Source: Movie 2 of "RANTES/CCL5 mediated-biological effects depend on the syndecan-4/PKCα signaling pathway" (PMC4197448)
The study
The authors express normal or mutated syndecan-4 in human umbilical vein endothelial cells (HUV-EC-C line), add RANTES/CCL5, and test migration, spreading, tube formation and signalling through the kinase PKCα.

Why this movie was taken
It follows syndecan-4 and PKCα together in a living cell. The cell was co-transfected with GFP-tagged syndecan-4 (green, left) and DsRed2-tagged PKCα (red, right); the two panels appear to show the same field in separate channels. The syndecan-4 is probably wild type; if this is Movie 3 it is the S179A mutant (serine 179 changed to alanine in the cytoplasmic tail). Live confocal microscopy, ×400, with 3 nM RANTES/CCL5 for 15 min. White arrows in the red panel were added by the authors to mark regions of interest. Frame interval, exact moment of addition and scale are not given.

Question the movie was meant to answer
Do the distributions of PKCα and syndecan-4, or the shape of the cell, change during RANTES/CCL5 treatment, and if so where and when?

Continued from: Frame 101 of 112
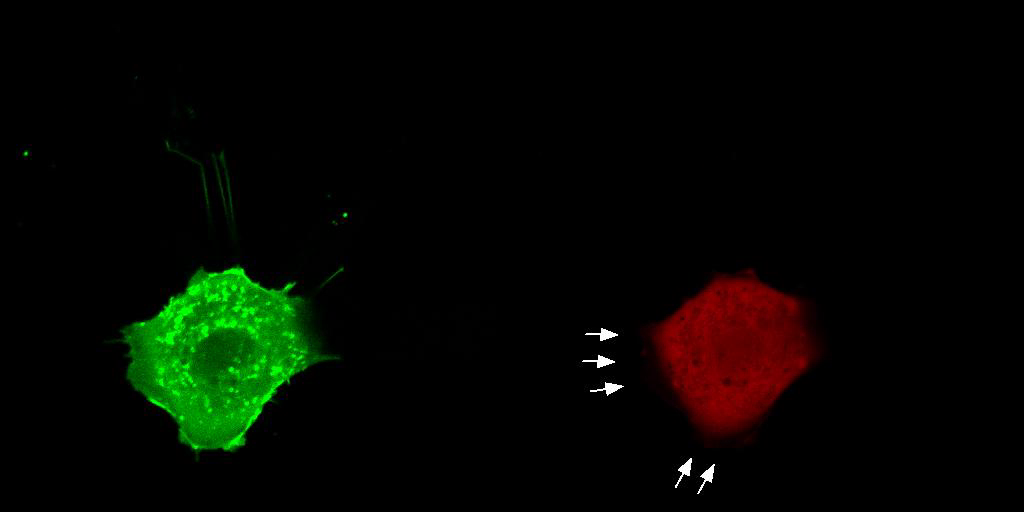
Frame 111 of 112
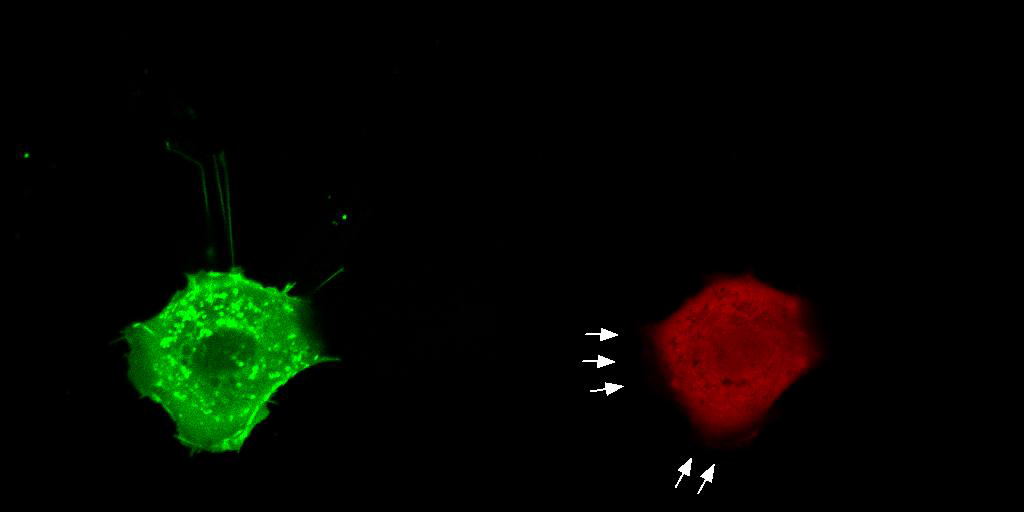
The cell keeps its compact shape and ruffles mainly at the lower arrowed lobe. Syndecan-4 thickens at the lobe's inner corner, forms a folded streak by frame 106, then lies as a line along the flank by frame 111, with a thin flap bulging beyond it. A small lamellipodium folding back and re-extending would do this. Faint PKCα-channel signal accompanies the fold, clearest around frame 106 and weaker by frame 111. The lobe's equally bright syndecan-4 edge carried no such signal around frames 83 to 86, so bleed-through is unlikely; trapped cytosol or short-lived recruitment would suffice.

The syndecan-4 border between the arrowed lobes thins, and the cap at the old process site squares off between two points, one meeting a retraction fibre. Syndecan-4 puncta keep regrouping around the nucleus.

PKCα stops dimming and recovers by a few per cent, which bleaching cannot do. It ends cytosolic, only slightly poorer in the nucleus, and sparse in both arrowed lobes, which syndecan-4 still fills. This movie therefore shows edge remodelling and one process retraction without sustained PKCα recruitment. Linking either to RANTES/CCL5 would need the time of addition and an untreated cell.

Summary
Syndecan-4 spans the endothelial plasma membrane; in other work the variable region of its cytoplasmic tail binds PKCα and PIP2 (PMC4735372), a coupling that helps control adhesion and actin. Here syndecan-4, most likely wild type, marks membrane, margins and perinuclear vesicles, while PKCα stays mainly cytosolic and poorer in the nucleus. From frames 1 to 31 the outline changes little, vesicles regroup, and one-step signal shifts at frames 23 and 31 probably reflect focus. At frame 33 a section probably nearer the substrate reveals thin margins and threads. The cell then remodels locally: the side lobe advances by frame 63 and partly collapses by frame 68. Between frames 68 and 71 the long process retracts in a single image step (about 20 s if the 45 distinct images span 15 min), leaving syndecan-4-bearing retraction fibres, probably because adhesions yield to actomyosin tension. By frame 78 the spread area is down by nearly a fifth and the nucleus has shifted away from the lost process. A small lobe grows at that site from about frame 81, then folds back by frame 101. The cell ends compact, ruffling at the lower lobe. PKCα brightness falls overall but rises in between (frames 58 to 68 and after 101), so bleaching alone cannot explain it.

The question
The movie answers the question partly. Cell shape clearly changes: edges remodel from about frame 48, and the long process retracts at frames 68 to 71. Syndecan-4 vesicles regroup throughout, and syndecan-4 concentrates briefly in the stump, ruffles and folds. The authors' legend says the arrows mark PKCα at the membrane. What is visible there is faint and transient: PKCα signal along the side lobe's edge (about frames 53 to 93, clearest at 76 to 81) and in the lower lobe's fold (clearest at frame 106). GFP bleed-through is unlikely, because equally bright syndecan-4 edges and puncta elsewhere lack it, so brief recruitment or cytosol trapped in ruffles remain. There is no continuous PKCα rim or lasting enrichment in either lobe. The movie cannot show that RANTES/CCL5 caused any of this: the addition time is unknown, focus shifts, and every film described in the paper's supplement is of a treated cell.

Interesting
1. The retraction fibres keep syndecan-4 from frame 71 to frame 111, without visible PKCα, and the cell protrudes again at their base. They could preserve adhesion sites that guide regrowth. Persistence is clear; guidance is a guess. Cut the fibres by laser and see whether regrowth moves, with integrin and actin labels.

2. The large syndecan-4 compartment deforms between frames 16 and 31, and a PKCα-channel spot follows its shape from frame 16 to 28, then is lost at frame 31. It could be an endosome holding PKCα, or an overexpression aggregate. The shared structure is fairly certain; PKCα's presence is not, because its syndecan-4 signal is saturated. Use GFP-only controls, endosomal markers and low or endogenous expression.

3. PKCα-channel signal appears in syndecan-4-rich ruffles at the side lobe, the new cap and the lower lobe, then fades, while other syndecan-4-rich edges lack it. Ruffling might briefly recruit PKCα, but thicker cytoplasm could look the same, so confidence is low. Compare it with free DsRed2 and a membrane dye in z-stacks, using total internal reflection imaging for folds touching the substrate, and repeat with S179A and without chemokine.

